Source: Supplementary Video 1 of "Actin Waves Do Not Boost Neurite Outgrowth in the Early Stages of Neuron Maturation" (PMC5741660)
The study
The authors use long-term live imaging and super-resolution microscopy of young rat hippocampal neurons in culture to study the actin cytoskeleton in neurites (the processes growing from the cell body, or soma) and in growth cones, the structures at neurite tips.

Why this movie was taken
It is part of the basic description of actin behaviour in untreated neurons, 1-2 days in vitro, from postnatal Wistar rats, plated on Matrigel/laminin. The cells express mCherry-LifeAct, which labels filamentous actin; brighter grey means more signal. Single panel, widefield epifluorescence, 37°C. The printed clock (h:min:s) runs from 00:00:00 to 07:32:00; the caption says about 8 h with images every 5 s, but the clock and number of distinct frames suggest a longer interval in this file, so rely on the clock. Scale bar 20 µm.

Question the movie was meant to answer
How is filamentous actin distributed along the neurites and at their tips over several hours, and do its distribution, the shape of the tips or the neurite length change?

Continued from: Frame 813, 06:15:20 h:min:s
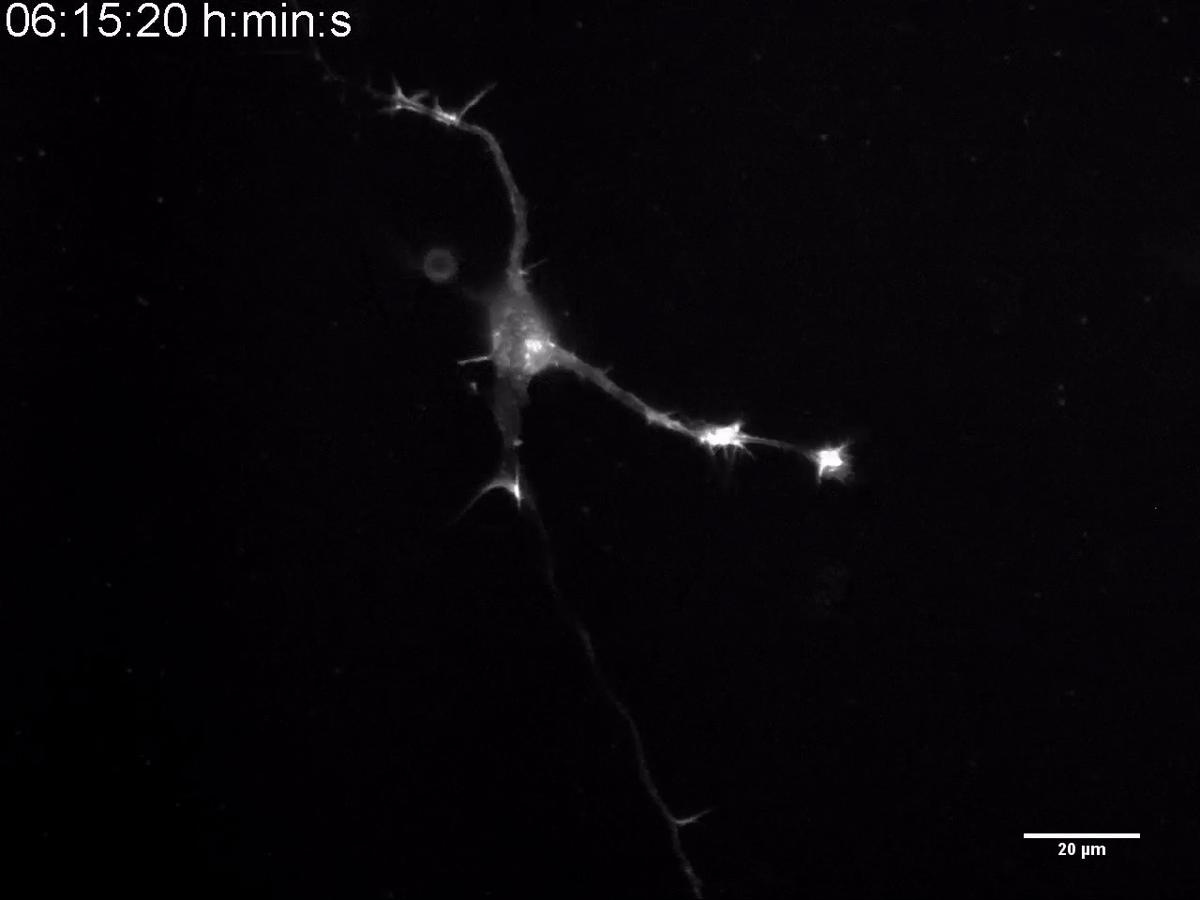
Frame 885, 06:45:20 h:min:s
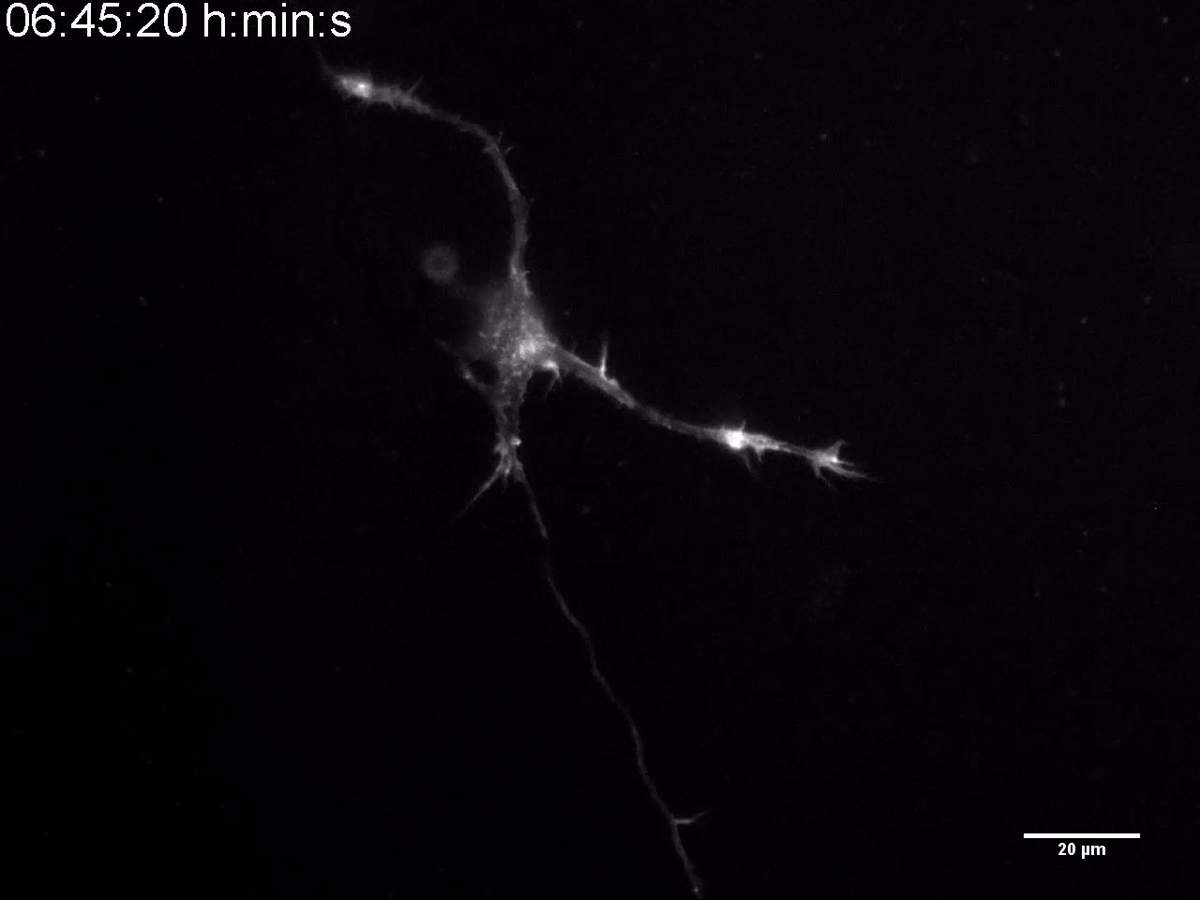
The neuron completes one wave cycle in its thick neurite and brings the next wave close to the tip, again with little lasting growth. The lingering actin wave has merged with the growth cone by 06:20, after a pullback of about 5 µm. The saturated cone regrows 7–8 µm by 06:30, stalls, and becomes thinner and dimmer. Meanwhile a new LifeAct patch, present near the soma by 06:30, speeds up from about 1 to about 2 µm/min. With the gap now near 16 µm, the cone's core has slipped back 3–4 µm, probably the start of another pullback.

The upper neurite sends one wave to the edge of the field by 06:31 and a second close behind, strengthening the case for delivery into the departing branch.

A patch gathers on the opposite process's stem at 06:25, passes the fork and travels 20–25 µm into the putative axon. It has disappeared there by about 06:43, probably through disassembly as before. The short branch thins meanwhile, but fresh filopodia now gather at the fork, perhaps another wave.

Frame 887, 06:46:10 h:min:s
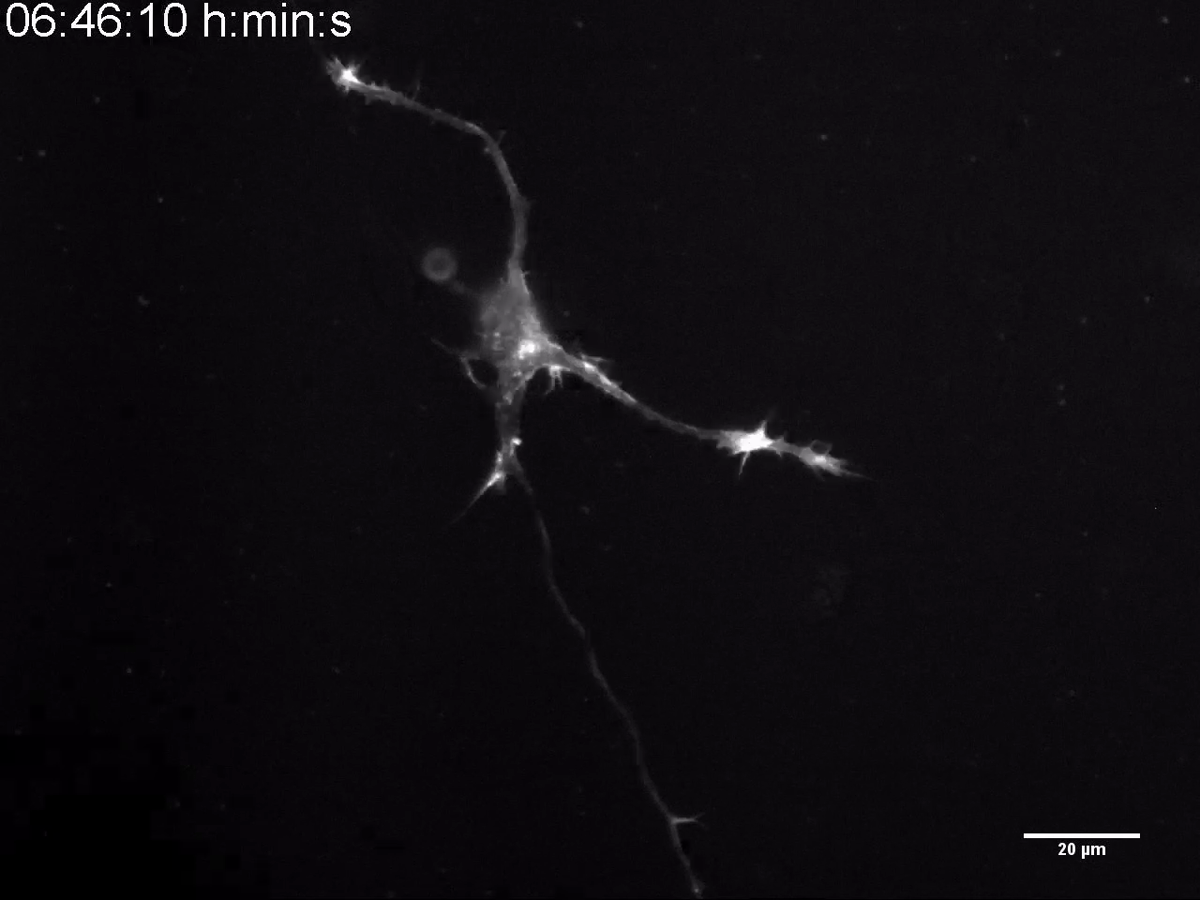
The neuron is driving actin waves outward in both long neurites and steering the fork's filaments toward the short branch. In the thick neurite, the LifeAct patch's core advances about 3 µm in 50 s, faster than its earlier 2 µm/min, and broadens with new filopodia. The growth cone ahead draws its core back 1–2 µm and its tip about 3 µm, closing the gap to roughly 11 µm. The earlier slip was therefore probably the start of pullback, again before contact.

At this neurite's base, an upright filopodium gives way to filaments lying along the shaft, possibly seeding the next wave. Slightly brighter signal throughout may exaggerate the increases.

The upper wave loses its trailing filaments and compacts into a spiky patch 2–3 µm farther out, consistent with disassembly behind and assembly ahead.

At the fork, filaments brighten in the short branch's root and fade in the putative axon's, supporting the suspected new wave. The short branch has not clearly lengthened, so whether this supply restores its lost cone remains open.

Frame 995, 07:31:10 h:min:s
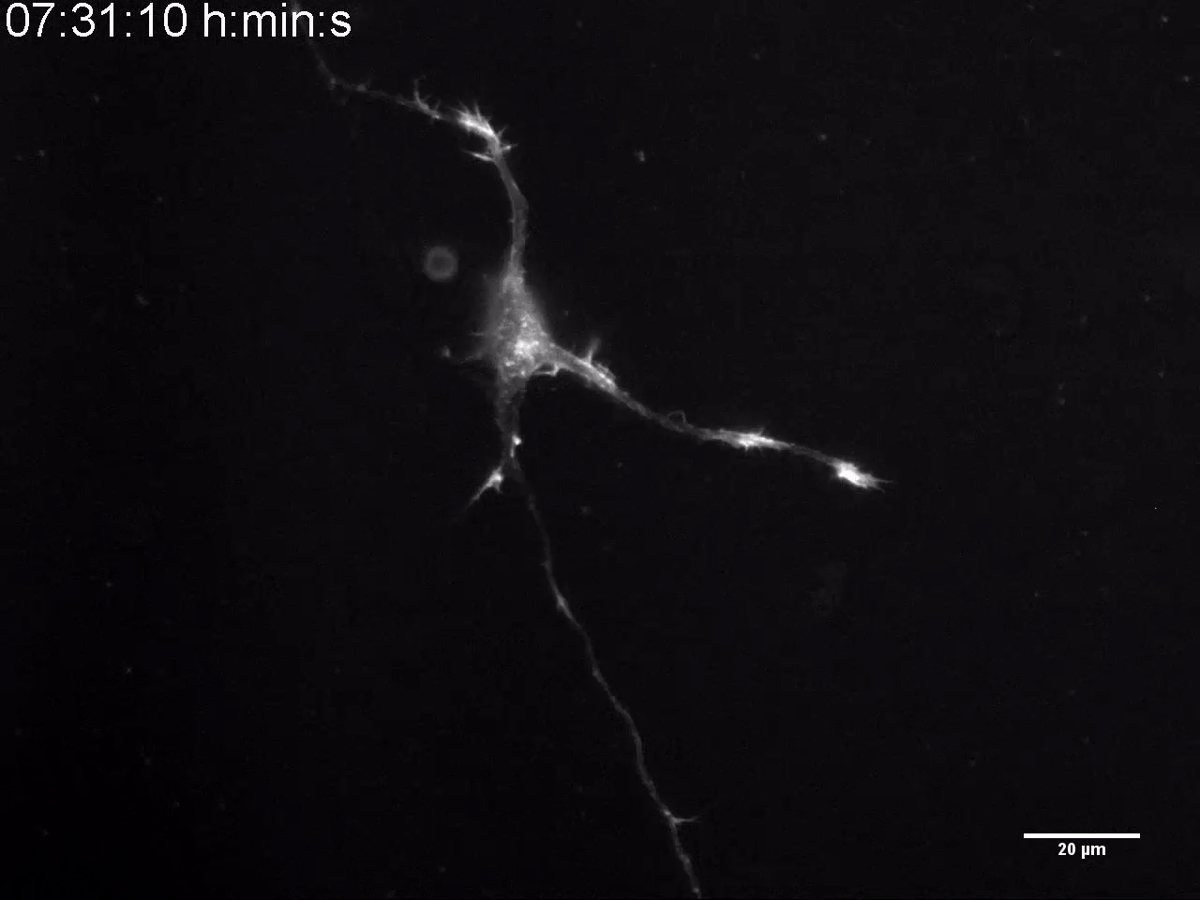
The neuron completes two more wave cycles in its thick neurite and prepares a third, still with almost no net growth. The approaching actin wave fuses with the growth cone by about 06:49, and the tip then advances 8–10 µm by 07:06. The next wave accelerates from roughly 1 to 2 µm/min; by 07:16 the tip has pulled back about 8 µm and the two have fused, although focus is lost from about 07:10 to 07:15. The tip regrows to almost the same limit while another LifeAct patch follows about 17 µm behind the cone and filaments gather at the base. Repeated supply without extension suggests that adhesion or microtubule advance limits growth.

At the fork, the wave enters the putative axon, so the earlier bias toward the short branch did not predict its route. It travels nearly 30 µm beyond the fork and has disappeared by about 07:06. A second follows and is only a weak swelling about 25 µm beyond the fork, probably disassembling. Filaments persist in the short branch's root, but its cone has not returned.

The upper neurite carries two waves to the field edge, at about 06:50 and 07:22, and their successor lingers at the bend, splaying filopodia.

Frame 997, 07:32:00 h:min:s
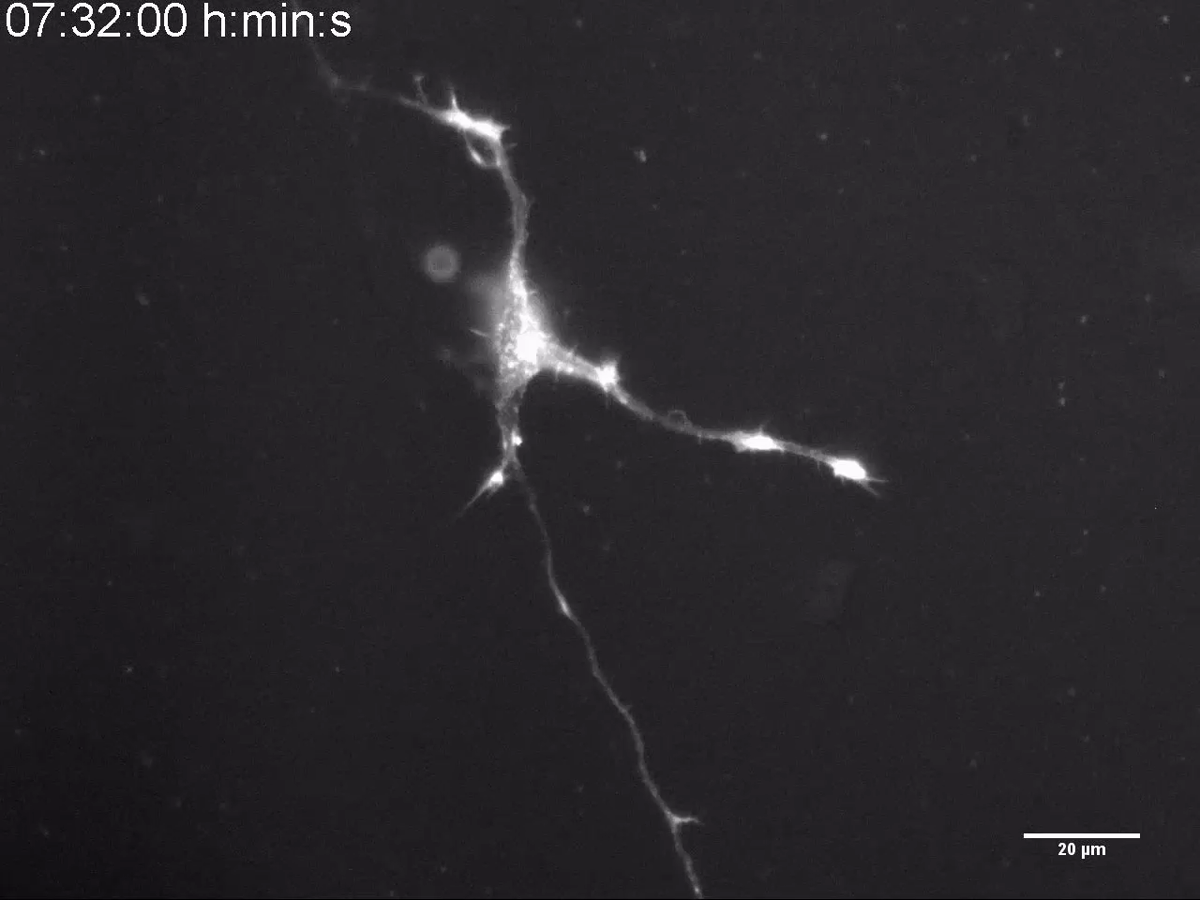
The neuron gathers filaments at the thick neurite's base into a compact, spiky LifeAct patch, probably a new actin wave, so three patches including the growth cone now sit along one neurite. The upright filopodium behind it has gone, consistent with local disassembly and reassembly. Signal rises throughout, background included, so the brightening itself is not evidence of added F-actin.

Ahead, the wave's core moves only about 1 µm outward while the cone becomes more compact and its core slips back about 1 µm. This could be the start of another pullback or ordinary reshaping. At the upper bend, spread filopodia give way to a looped bundle as the patch lingers. The putative axon's weak swelling and the short branch's root barely change.

The recording thus ends in mid-cycle: F-actin remains concentrated at tips and in travelling patches, and the thick neurite still shows no lasting growth despite repeated delivery.

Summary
This neuron keeps its F-actin at growth cones and in travelling, cone-like actin waves, while shafts and soma stay dimmer. At the start only the cones are bright. By 3 min a patch already trails the upper neurite's cone, and by 8 min a wave leaves the soma along the thick neurite. Waves then arise near the soma, or on its edge, and move outward at about 1.5–3 µm/min, probably by assembly ahead and disassembly behind. In the thick neurite a cycle repeats: the tip pulls back, wave and cone fuse, and the tip regrows (e.g. 00:48–01:15, 04:26–04:34, 07:06–07:21). After early growth, this neurite mostly oscillates, so repeated delivery of filaments probably does not limit its extension; adhesion or microtubule advance may. In another movie of this study, neurites extend for hours where the authors mark actin waves as absent, so waves are probably not required for long growth. The upper neurite lengthens strongly by 02:10, then a wave leaves its shaft at about 04:04 as a new branch, which later waves follow. The short branch shows similar cycles but loses its cone from about 05:36. Waves entering the putative axon fade. The movie ends in mid-cycle, with three patches in the thick neurite.

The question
Partly answered. Distribution is clear: F-actin is concentrated in four cones at 00:00:00, and later also in moving shaft patches (02:10:20, 04:22:00, 07:32:00). Tips clearly change shape, alternating between fans, wedges, spikes and compact masses. Length changes differ between neurites: the upper one roughly doubles by 00:52 and is about 2.5 times its starting length at 02:10. The thick one gains nearly 20 µm by 00:46, then swings by up to about 20 µm per cycle; its later maxima are lower, and it ends about 8 µm beyond its starting length. The short branch shortens to filaments near the fork. The movie cannot show whether waves cause these changes. A 38 min gap after 01:32, saturated cones, focus drift and brightness jumps limit timing and prevent measuring F-actin amounts, and the putative axon's tip lies outside the field.

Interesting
First, growth cones often retract before a wave reaches them: in the thick neurite 2 µm of length is lost with wave and cone cores still roughly 15–33 µm apart. A similar retraction, followed by growth on fusion, is known from other hippocampal neurons, and pulling forces along the neurite were proposed (PMC5372798). Contractility or weakened adhesion may spread ahead of the wave. I am confident of the timing, but not of the mechanism. In the study's blebbistatin movie, patches still travel but the tip is thin, lacks a fan-shaped cone and shows no obvious pullback; this fits a role for myosin, in one neuron. Traction-force and paxillin imaging would test it further.

Second, waves from the fork fade about 20–30 µm into the putative axon, whereas those in the thick neurite reach the cone. The axon's shaft may lack wave-sustaining regulators or adhesion. Fading recurs at least five times, but axon identity is unproven. Axonal markers, many cells and local Rac activation could test this.

Third, a compact LifeAct cluster becomes distinct in the soma beside the thick neurite's root by about 02:30 and persists to the end. It could be an internal actin hub near the centrosome, where F-actin puncta gather in other young hippocampal neurons (PMC6893363), or a ruffle on the upper surface; LifeAct aggregation is also possible. Confidence is low in widefield. Confocal imaging with centrin labelling and phalloidin staining would distinguish these.

